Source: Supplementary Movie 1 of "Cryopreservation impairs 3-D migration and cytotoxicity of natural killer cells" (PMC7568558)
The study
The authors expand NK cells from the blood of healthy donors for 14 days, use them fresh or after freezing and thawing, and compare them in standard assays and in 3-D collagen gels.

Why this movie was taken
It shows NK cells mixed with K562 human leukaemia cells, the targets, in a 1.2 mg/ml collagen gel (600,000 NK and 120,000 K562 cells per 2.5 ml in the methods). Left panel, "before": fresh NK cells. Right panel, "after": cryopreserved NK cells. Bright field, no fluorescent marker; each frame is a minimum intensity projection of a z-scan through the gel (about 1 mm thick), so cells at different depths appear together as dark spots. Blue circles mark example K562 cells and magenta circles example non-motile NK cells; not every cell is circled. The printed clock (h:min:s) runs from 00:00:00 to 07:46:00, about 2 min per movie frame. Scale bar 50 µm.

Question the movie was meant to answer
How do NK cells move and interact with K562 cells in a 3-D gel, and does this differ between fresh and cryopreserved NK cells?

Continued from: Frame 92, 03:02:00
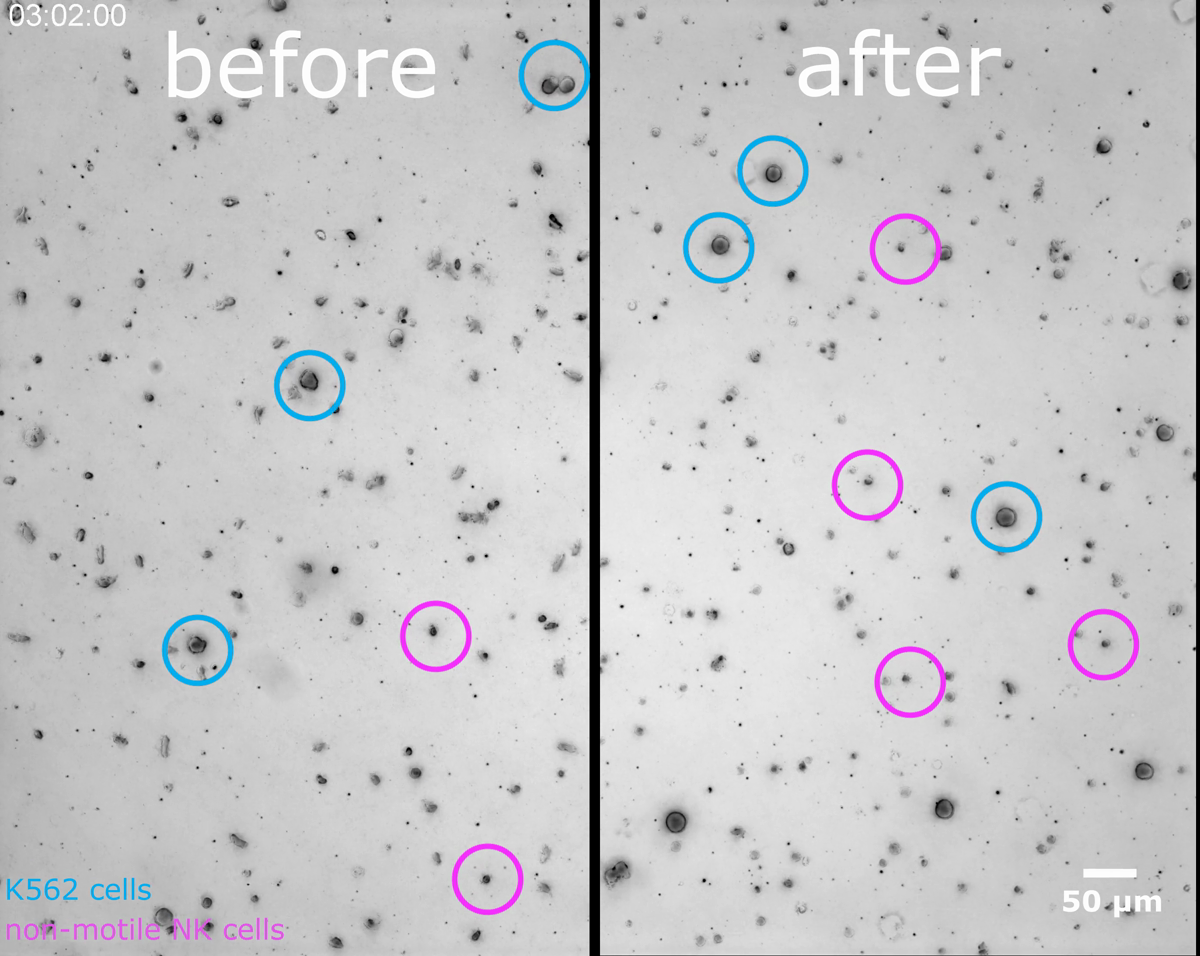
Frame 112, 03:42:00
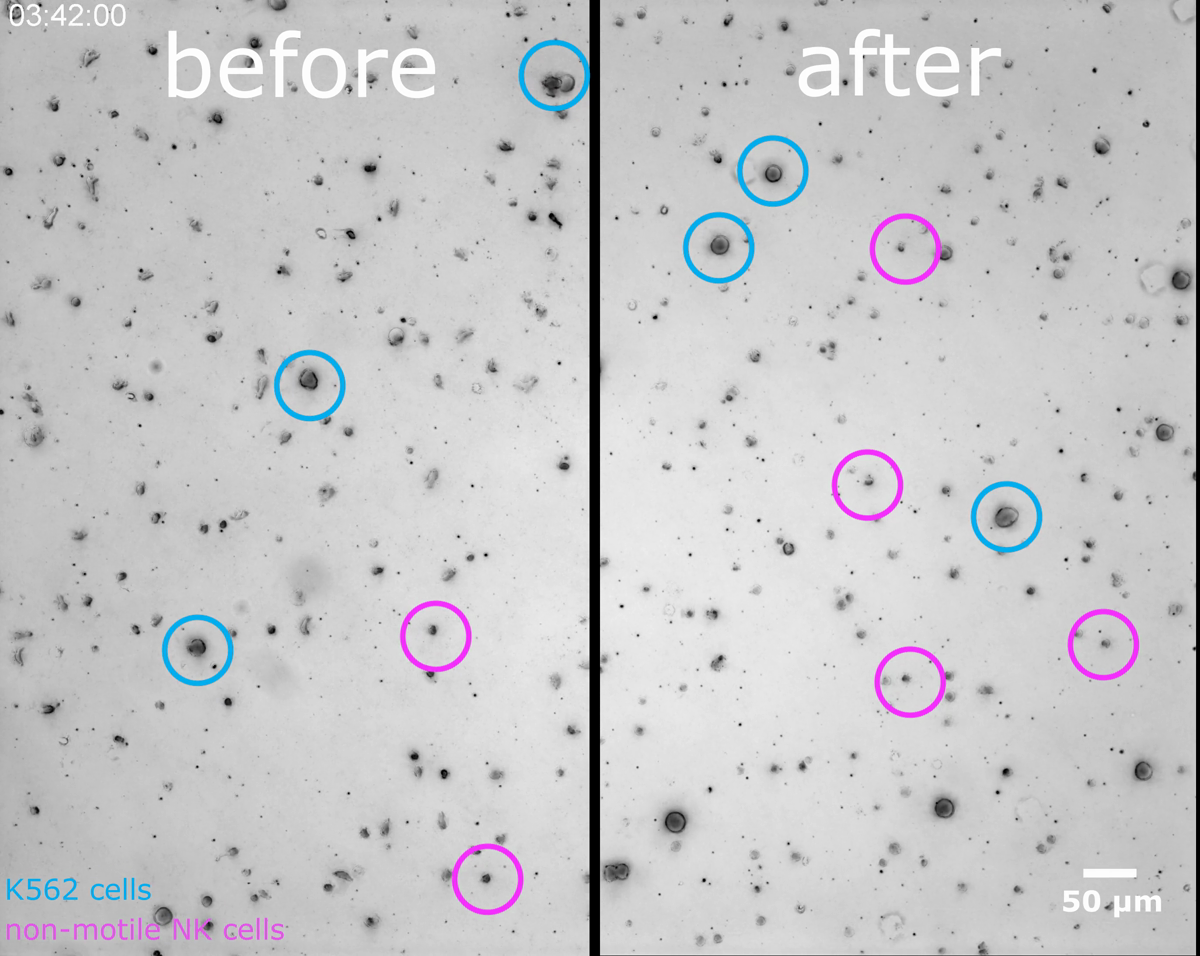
The left K562 of the touching pair breaks down, probably killed by fresh NK cells. NK profiles press on its left side from 3:06 to 3:18; it is round again at 3:22, and at 3:26 an NK cell with a trailing process attaches at its lower left. Between 3:30 and 3:34 the target collapses into a dark core with ragged extensions, and by 3:42 it is lumpy and smaller while its partner stays round. Collapse within minutes of contact fits perforin-granzyme or death-receptor killing, and it follows about two hours of repeated NK contact. Attached NK cells add to the lumps.

At the angular upper K562 the circling NK cell has left by about 3:10, and brief later visitors (3:32, 3:36) leave it unchanged. NK cells surround the lower circled K562 at 3:04 to 3:10 and move off; it stays restless in outline but whole.

After freezing, the furrow of the lower-left K562 deepens at 3:04 to 3:08 and two lobes persist to 3:42, as expected of daughters after division. The rightmost circled K562 has been oval since about 3:26, with no NK cell touching it. Most thawed NK cells stay fixed.

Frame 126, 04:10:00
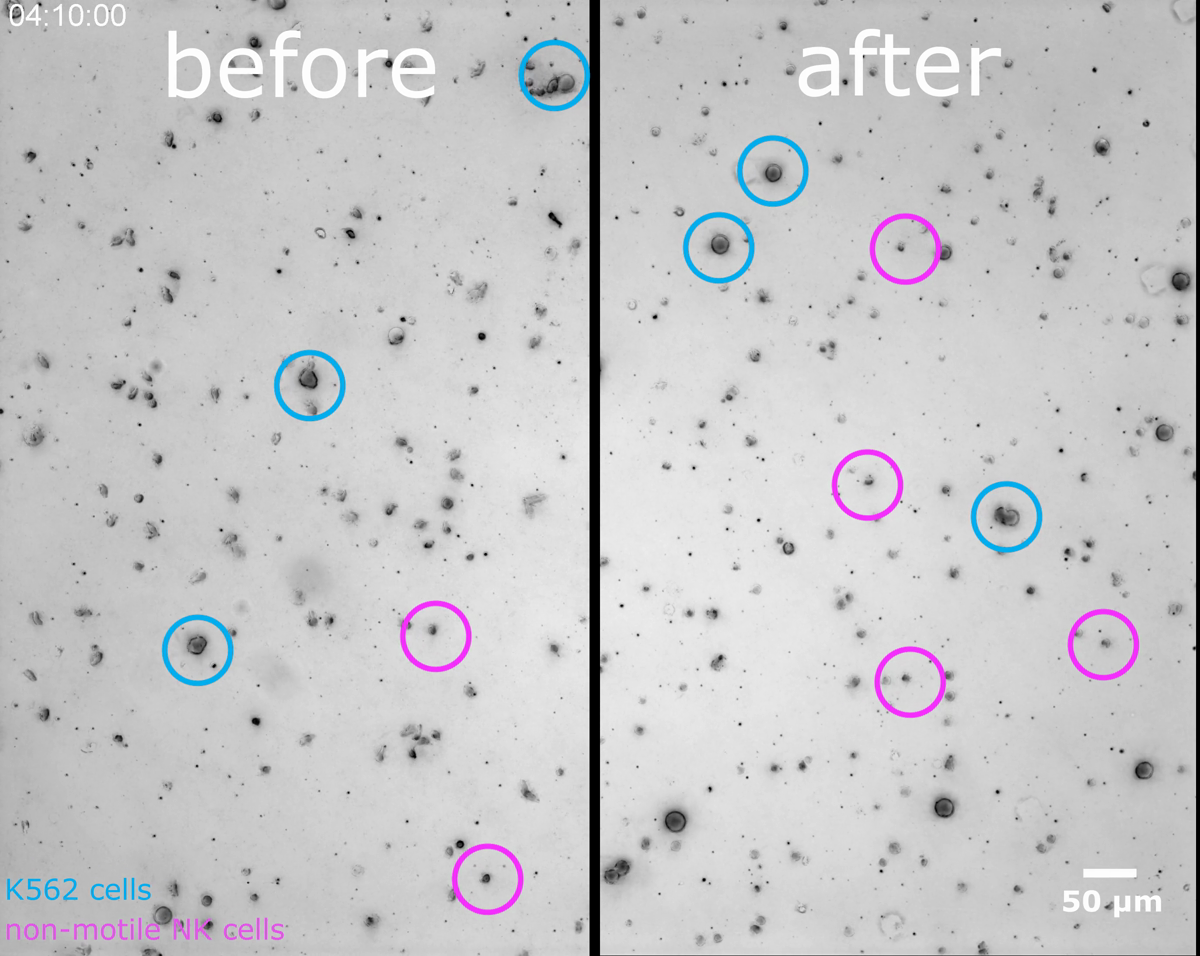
The left K562 of the touching pair is disintegrating. From 3:46 to 4:10 its core shrinks and elongates, ragged material surrounds it, and a chain of small bodies trails to its lower left. Some are probably fragments and others NK cells, which still gather around it. Half an hour without recovery makes death likely. Its partner, in contact throughout, stays smooth and round, so any killing is confined to one target.

The other fresh-panel targets survive. The lower circled one still shifts between oval and rounded outlines, whether or not an NK cell is near. The angular one stays mostly unvisited until NK cells appear above and below it at 4:10.

After freezing, the rightmost circled K562 probably divides. Oval at 3:42, it blebs at the surface from 3:46, a cleft cuts in by 3:52 to 3:56, and two lobes of similar size remain at 4:10. No NK cell touches it, which argues against an attached effector. The lower-left K562 now shows two rounded lobes and no fragmentation, so its division also looks complete or nearly so. A few small NK cells have shifted, but most stay fixed, so search remains the main visible deficit.

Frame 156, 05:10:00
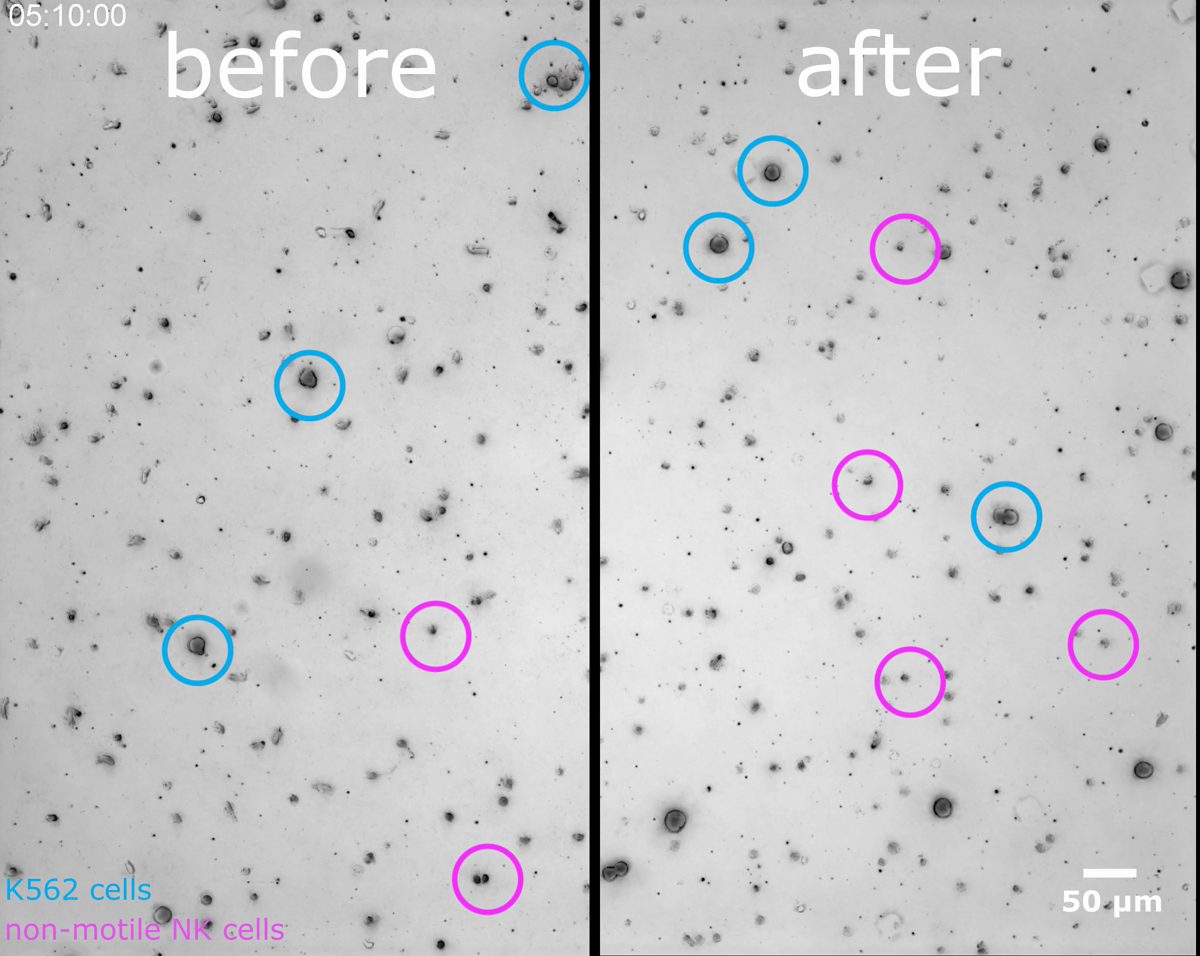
The left K562 of the touching pair is now almost certainly a corpse. By 4:46 it has become a small, smooth, dark-rimmed sphere about 11 µm across, against about 15 µm when intact, with several still fragments beside it, and it does not change again to 5:10. A K562 killed in a companion movie of this study also ends as separate small bodies. Its partner remains a large, round, pale cell to the end of this interval, but fresh NK cells now turn to it: they lie above and below it at 4:52, on its outer side from about 4:58, and spread over its upper edge at 5:10. Whether they injure it cannot yet be seen.

NK cells lie beside and below the angular K562 from 4:44 to 4:56 and then leave it unchanged. The lower circled one has an NK cell at its left at 4:20 and looks narrow at 4:30; its outline keeps varying, but it stays whole.

After freezing, the rightmost circled K562 and the lower-left one keep their two lobes for the full hour without fragments. Stable pairs of similar lobes with no NK cell attached favour division over injury. Most thawed NK cells still stay fixed.

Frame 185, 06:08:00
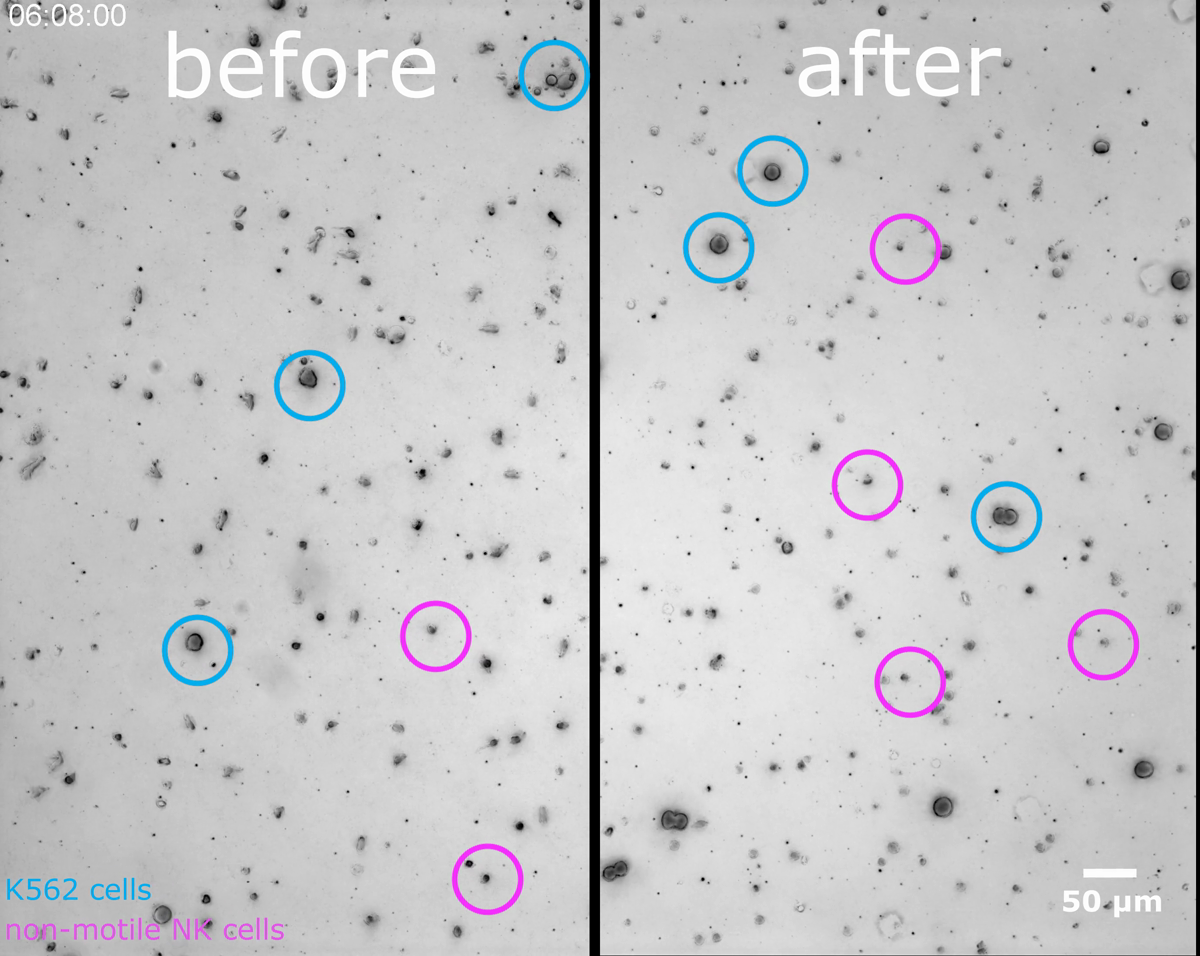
Another K562 beside the cryopreserved NK cells divides. The uncircled target in the lower gel, round at 5:10, becomes oval at 5:32, blebs on both sides at 5:36 to 5:44 while a straight partition forms across its middle, and is a smooth pair of similar halves from 5:52 to 6:08. Elongation, blebs at the poles and two equal halves within about 20 minutes are what cytokinesis looks like. A small NK cell passes nearby but does not settle on it. The rightmost circled target and the lower-left one keep their paired shapes, so three targets have probably divided: lightly visited leukaemia cells can multiply here. A few thawed NK cells still crawl, including near circled non-motile ones around 5:46 to 5:54.

The fresh NK cells still search vigorously. The dead left cell of the former touching pair stays a still, dark-rimmed sphere among fragments. Its partner remains recognisable as a larger, pale cell, now with a small dark body fixed on its upper edge from 5:12, probably an attached NK cell or a piece of membrane; injury is possible but unproven. The angular K562 does not change through further visits, and the lower circled one keeps changing outline but stays whole.

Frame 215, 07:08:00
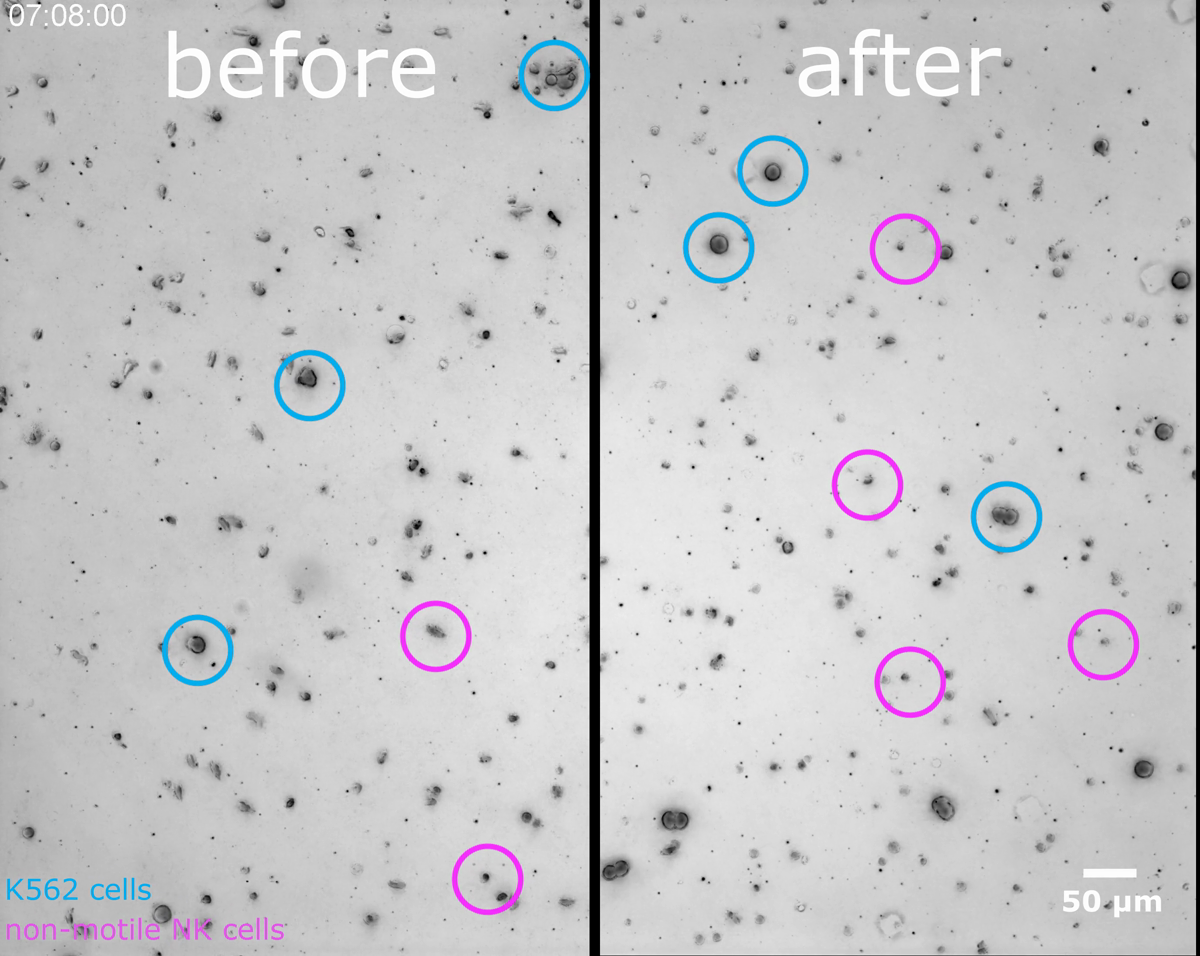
The K562 cells facing cryopreserved NK cells go on growing. The lower-left, rightmost circled and lower-gel pairs all stay together as two similar halves without fragmenting, as expected of daughters that remain in contact. A fourth target in the lower gel, round until about 6:38, becomes oval from 6:44 and is elongated with indented sides by 7:08, with no NK cell beside it; this probably begins another division. A smaller uncircled cell near the upper right keeps changing shape, as it has for hours without an NK partner, so its present irregular outline is not new damage. A pale, elongated cell newly seen in the lower gel again shows the motile minority, while most thawed NK cells hold position.

The fresh NK cells still rearrange throughout the gel after seven hours, so their search has not obviously run down. The angular K562 is touched at 7:08 without changing, and the lower circled one stays restless but whole. The former touching pair remains a small, dark-rimmed sphere beside a larger pale cell with a body fixed to its edge. An elongated profile over the upper circled non-motile NK cell at 7:08 is probably a passing cell, since the compact one had kept its place until then.

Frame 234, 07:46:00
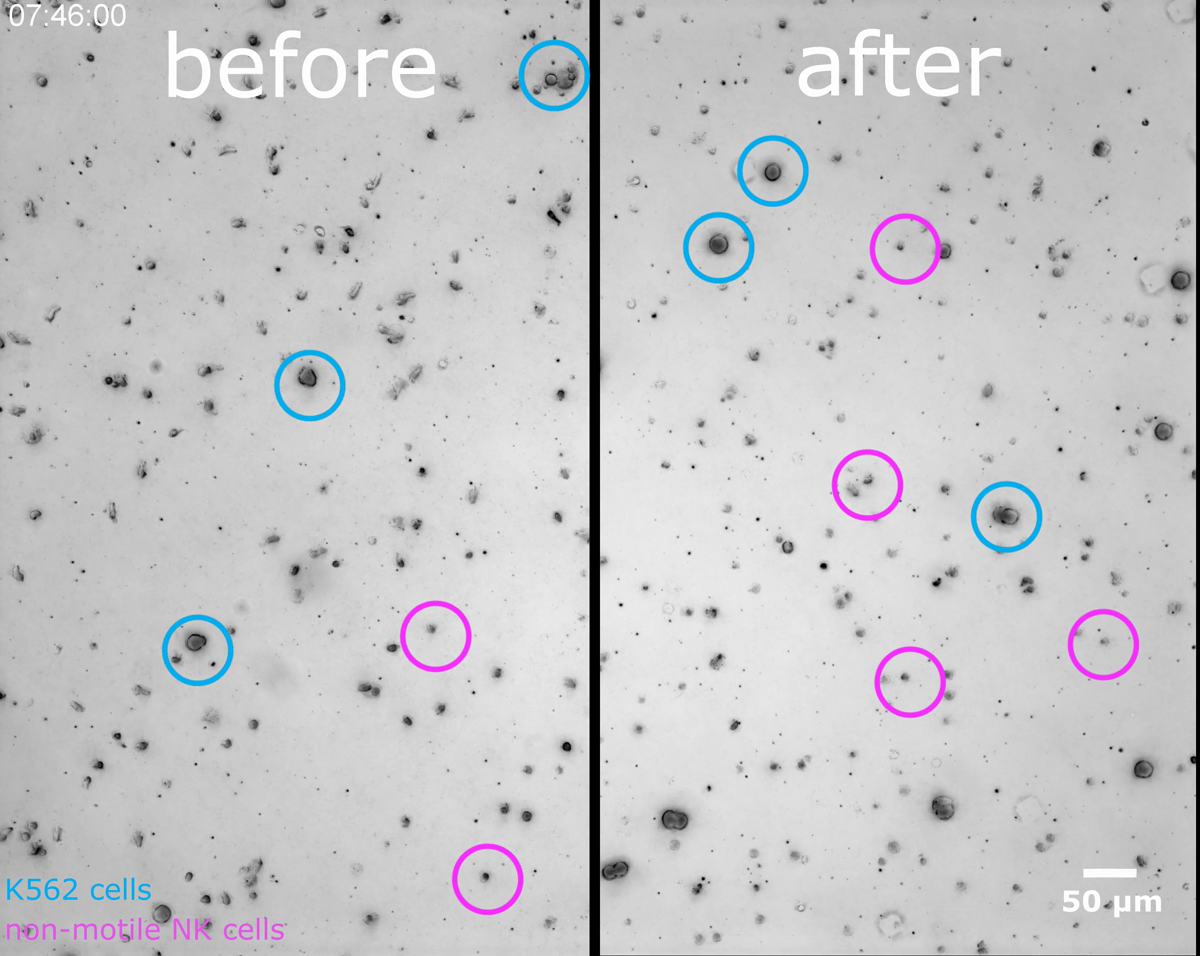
The fresh NK cells are still searching at the end of the movie. Roughly 55 to 60% of NK-sized bodies are moving late in the movie, little different from the start, against about 5% after freezing. NK cells touch or overlap the angular K562 at 7:14 to 7:20, yet it ends exactly as it began, as unchanging as the circled non-motile NK cells. It may be a resistant target, or one already dead or inert. The lower circled K562 still alters its outline and is whole. In the former touching pair the left cell remains a shrunken sphere with fragments, and its pale partner keeps a small body on its edge; the left one has probably been killed, the other's state is uncertain. The upper circled non-motile NK cell is visible again from 7:14, so a passing cell had covered it.

After freezing, the three K562 pairs stay together without fragmenting. The fourth, lower-gel target develops a cleft from about 7:12 and by 7:24 to 7:46 has two unequal compartments, so it is probably dividing too. One or more small cells visit the middle circled non-motile NK cell, but most thawed cells stay fixed. The clearest deficit is therefore search; too few sustained encounters occur to judge whether killing on contact is also impaired.

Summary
NK cells must crawl through the collagen to reach K562 cells, because killing needs contact: a synapse that delivers perforin and granzymes, or death-receptor engagement. Fresh NK cells were polarised and motile from the first minutes to 7:46: about 55 to 60% of NK-sized bodies were moving at any time, against about 5% after freezing. They met targets repeatedly. One was probably killed: the left K562 of the touching pair was held for 15 to 20 minutes from 1:34, looked lumpy from about 2:04, collapsed at 3:30 to 3:34 after a new contact, and by 4:46 was a still sphere of about 11 µm (from 15) among fragments. Its partner stayed round until NK cells settled on it near 5:00, and ended pale with a small body attached; its fate is unclear. The lower circled K562 changed shape almost continuously from 1:20 but never broke up. The angular K562 was crowded around 0:46 and 1:54, and probably circled from 2:50 to 3:02, yet never changed. Most cryopreserved NK cells kept their places. Their targets were little visited and none clearly died. Three K562 cells divided: the lower-left one (furrow 3:02 to 3:08), the rightmost circled one (3:46 to 3:56) and one in the lower gel (5:36 to 5:44). A fourth probably began at about 7:08.

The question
The movie answers the question partly. It is clear on movement: freezing and thawing cuts the motile fraction about tenfold in this gel, with no visible recovery over nearly eight hours. Some of the immobile bodies in both panels are debris or targets, so the true NK fractions differ somewhat. Visits to targets also fall. On killing, the movie is weak: one probable kill, with fresh cells only, few visible targets, merged depths and no death marker. Thawed cells made too few sustained contacts to judge their killing, and one field per condition cannot show donor variation.

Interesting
First, targets divide beside thawed NK cells, so poor search allows tumour growth as well as survival. I am confident of three divisions: elongation, blebs at the poles, a furrow and two equal lasting halves, with no NK cell settled on them. Polar blebbing is known in anaphase (PMC8065111). A difference between panels is not shown, because so few fresh-panel targets are visible. A histone reporter in K562, with gels lacking NK cells, would test it.

Second, targets under fresh attack met very different fates. The killed cell had repeated contacts over two hours. In another collagen assay with K562, contacts lasted about 48 minutes on average and 57% ended in death (PMC6650390), far longer than the few-minute visits to the angular cell. That cell was as rigid as the non-motile NK cells, so it may have been dead or inert from the start, and its survival proves little. The lower circled cell's restless outline may be sublethal injury, an adherent NK cell, or K562 blebbing of its own, which also occurs in the thawed panel without NK contact. Calcium and caspase reporters in K562, with confocal tracking and a degranulation marker, would separate these.

Third, motility after thawing looks nearly all-or-none: a crawling minority among stationary neighbours. This could mean mixed death and survival, or living cells unable to polarise. Elsewhere about 75% of NK cells died within 24 hours of thawing, through granzyme B leakage (PMC11087472), so death is plausible here but unseen. Viability dyes, F-actin imaging and tracking over longer recovery would distinguish them.

